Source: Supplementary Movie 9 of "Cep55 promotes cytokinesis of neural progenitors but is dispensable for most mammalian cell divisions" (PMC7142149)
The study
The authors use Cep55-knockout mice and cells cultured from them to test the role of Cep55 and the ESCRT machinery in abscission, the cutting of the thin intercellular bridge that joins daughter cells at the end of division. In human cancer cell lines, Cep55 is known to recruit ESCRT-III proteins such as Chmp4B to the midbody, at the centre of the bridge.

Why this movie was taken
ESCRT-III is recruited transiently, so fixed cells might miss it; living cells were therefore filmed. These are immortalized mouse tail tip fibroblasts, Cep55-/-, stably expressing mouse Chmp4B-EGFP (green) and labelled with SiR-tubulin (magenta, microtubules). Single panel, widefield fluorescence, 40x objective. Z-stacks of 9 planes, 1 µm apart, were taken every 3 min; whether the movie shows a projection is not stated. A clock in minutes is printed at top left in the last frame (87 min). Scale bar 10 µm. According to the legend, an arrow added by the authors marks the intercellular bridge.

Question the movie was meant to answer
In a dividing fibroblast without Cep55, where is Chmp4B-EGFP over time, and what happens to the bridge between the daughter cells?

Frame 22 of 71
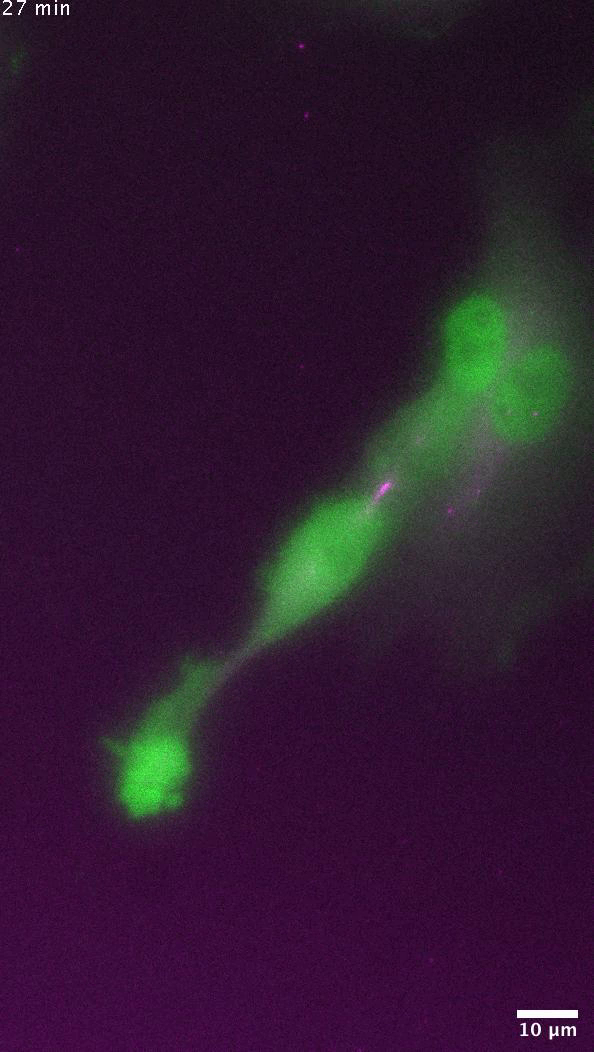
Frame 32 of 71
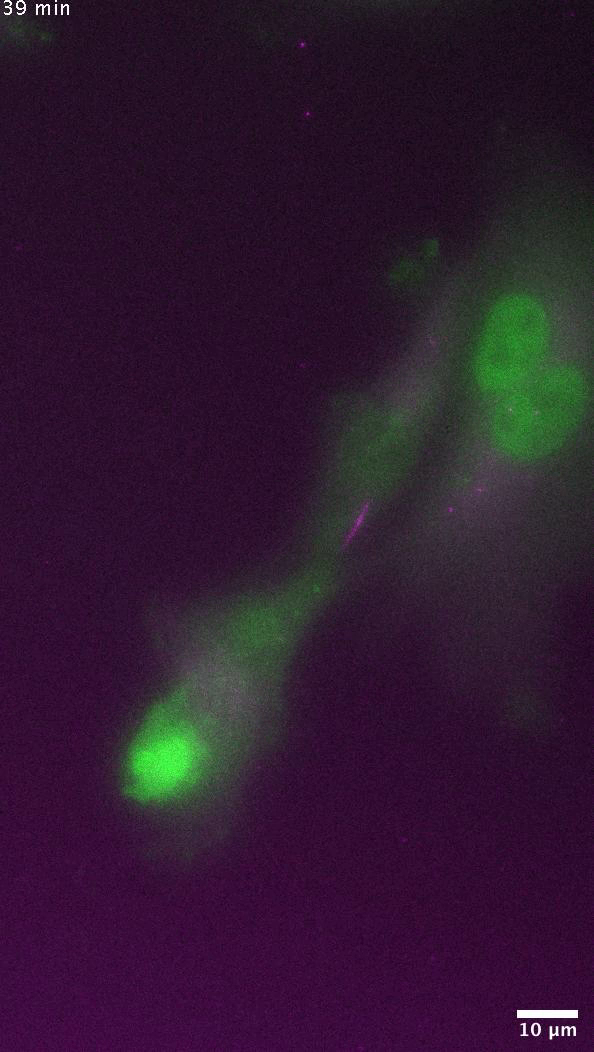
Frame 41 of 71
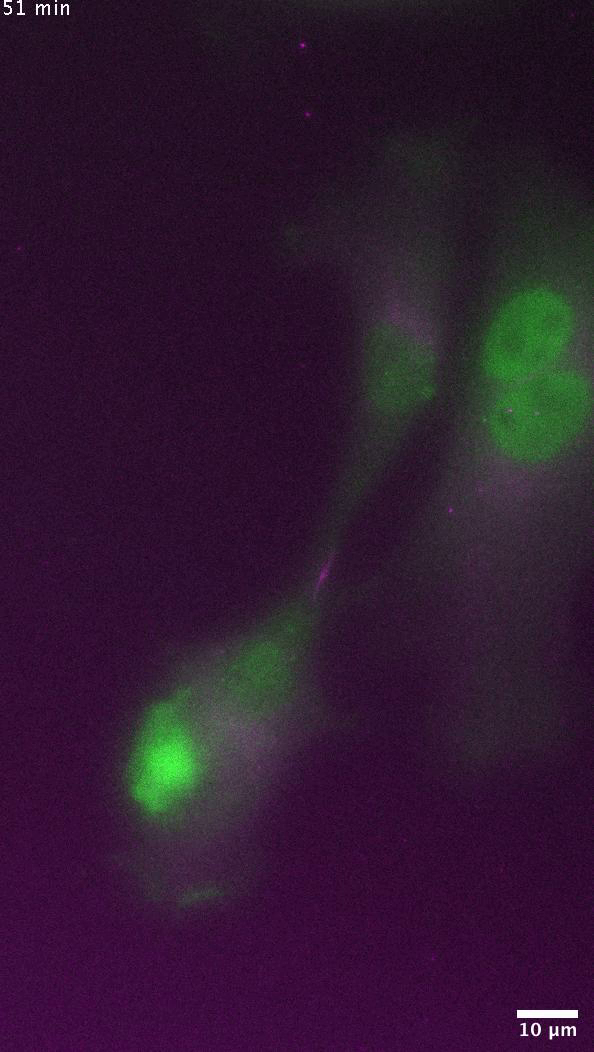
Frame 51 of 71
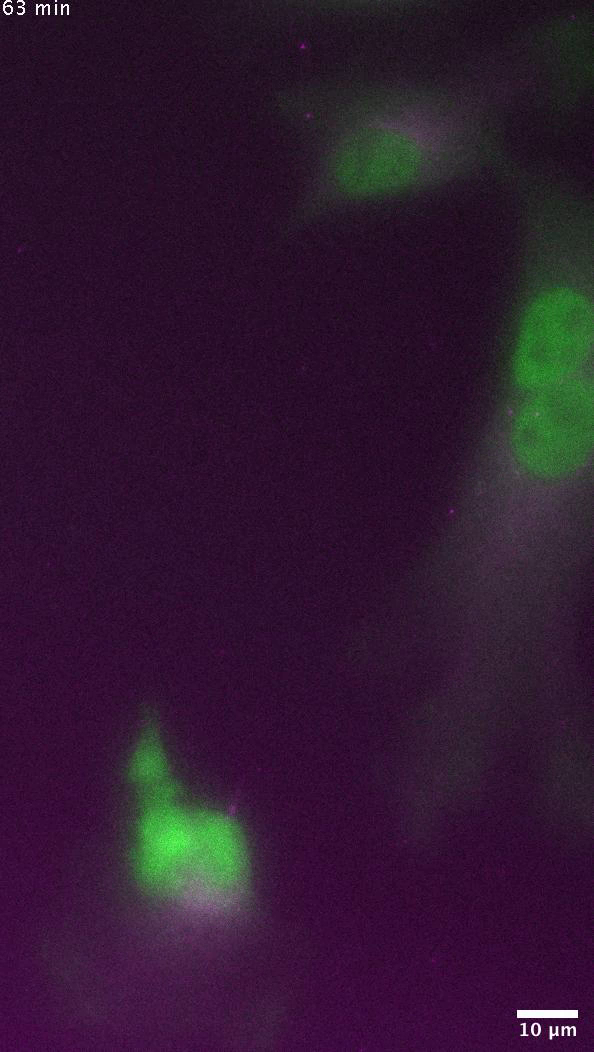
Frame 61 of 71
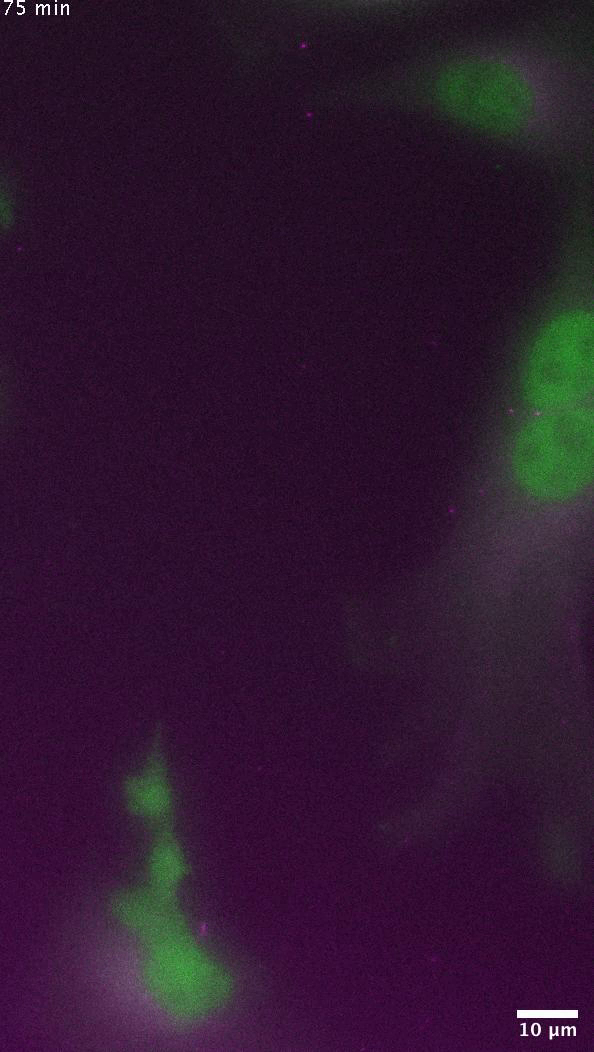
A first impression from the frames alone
The bridge remnant stays stretched out for about 6 min after the visible link is lost, then snaps back about 45 µm. Seen: between 51 and 54 min the tail-free daughter springs away and no visible cytoplasm reaches the bundle from her side. The bundle nevertheless stays extended at the tip of a thin stalk at 54, 57 and 60 min. By 63 min the stalk is gone, its owner has collapsed into a compact mass, and her nucleus has moved by roughly 20 µm. Inference: a freely cut stalk under tension should recoil at once, so something probably anchored its tip, either a membrane tether below detection or adhesion of the midbody region to the substrate. If so, loss of the visible bridge and true mechanical or topological separation are different events, and separation times scored by eye could be several minutes too early.

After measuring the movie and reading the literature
Stretched bridge stump snaps back late
In one dividing mouse cell without Cep55, the stump of the bridge between the daughters stayed stretched for at least 6 minutes after no clear link could be seen and then snapped back about 44 µm, perhaps because a very faint thread was still holding it.

First, what could not be shown: no thread is detected across the gap at 57 or 60 min, and no membrane marker, cutting experiment or faster film exists here. The cause of the delay is therefore inferred, from one mutant cell.

The observation itself is real. A fibroblast without Cep55 divides and its daughters crawl apart. From 54 to 60 min the microtubule bundle of the bridge sits on a 12-14 µm stalk belonging to one daughter. Between 60 and 63 min it moves 44.3 µm towards that daughter, whose nucleus moves 19.3 µm and whose body contracts. Debris stays put, so this is not drift.

The motion before the snap is informative. When the sister sprang away between 51 and 54 min the bundle was carried 8.3 µm towards her, then crept back at under 1 µm/min. A clean cut before she left predicts the opposite, and a fixed adhesion predicts no movement. A stretched, weakening link predicts both. At 54 min a faint green line may cross the gap (above 15 of 15 controls), though mostly near the sister, where it could be her own tail. At 57 and 60 min an added thread of 2 grey levels would have been found, so any remaining link is clearly fainter than the stalk.

Of three comparable fluorescence movies, one shows something similar. In wild-type Movie 7 a very faint bridge is detectable at 135-141 min and not reliably so at 147-156 min; by 159 min its bundle has jumped about 73 µm to the far daughter. So a bridge at the edge of detection can carry load, and this does not need loss of Cep55. Part of that bridge stayed visible, so it is not an exact match. In Movies 8 and 10 the remnant lies against a cell.

The paper already places the cut after 60 min: its arrow marks that frame as the bridge before abscission, and Fig. 6m marks the sister's side. The worry that this cell was scored several minutes early does not apply. The passages found do not describe the delay or the snap. The nearest paper opened reports rupture of stretched bridges by migrating human fibroblasts; recoil after laser cutting is also known.

I put an unseen thread holding until 60-63 min at about 60%, ordinary rear retraction of an already free cell at about 20%, and adhesion of the tip at about 14%. A membrane marker imaged every few seconds would decide.

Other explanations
1. Cut by 54 min, stalk behaving as an ordinary trailing tail; the 63 min event is rear retraction of a migrating cell. For: no thread found at 57 and 60 min; stalk length about constant; body contracts and nucleus moves 19.3 µm at the same time. Against: the authors place the cut after 60 min. About 20%.

2. Cut by 54 min, tip held by adhesion to the substrate. For: abrupt release; bundle tilts at 60 min. Against: the bundle moves about 2.7 µm every 3 min, so it is not pinned; a sliding adhesion, or one beyond the bundle, stays possible. About 14%.

3. Tip stuck to the neighbouring binucleate cell. For: its thin edge is near. Against: green is about background 25-45 px (4-7 µm) to the right of the bundle. About 5%.

4. Drift or frame-order artefact. Excluded by fixed debris and frame differencing. About 1%.

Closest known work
Nearest: PMC5823655 (opened, passages): human fibroblasts whose migration stretches the bridge until it ruptures without ESCRT. Same idea of a traction-loaded bridge; differs in detached and re-plated cells, and the passages read do not describe a delayed snap after the visible link is lost.

PMC7142149 (source, opened): same cell, bridge called intact at 60 min; delay and recoil not described.

PMC9730121 (opened, passages): review of nN bridge tension, recoil after laser cutting and traction-mediated fission. Same recoil, but by laser.

PMC10908825 (abstract only): microtubule and membrane cuts are separate events in HeLa cells.

Left as new: one measured example of the delay and the 44 µm snap in a Cep55-/- fibroblast.

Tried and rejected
Thread search at 57 and 60 min: negative in both channels. Tubulin at 54 min: negative. First gap tests with fewer controls and other geometry left the 54 min line unclear; superseded by checks. The 60 min result of a check and the path-following of a check are contaminated by the authors' arrow and not used; a check masks the arrow. Contact with the neighbouring cell: not supported. Sister's recoil at 63 min (9.7 µm): no larger than her earlier steps, so not evidence. My earlier claim of a long invisible link in Movie 7 was too strong: with 12 controls it is detected at 135-141 min. In a check the Movie 7 tracker hit stray objects at frames 68, 116 and 125; the position at 125 was read by eye.

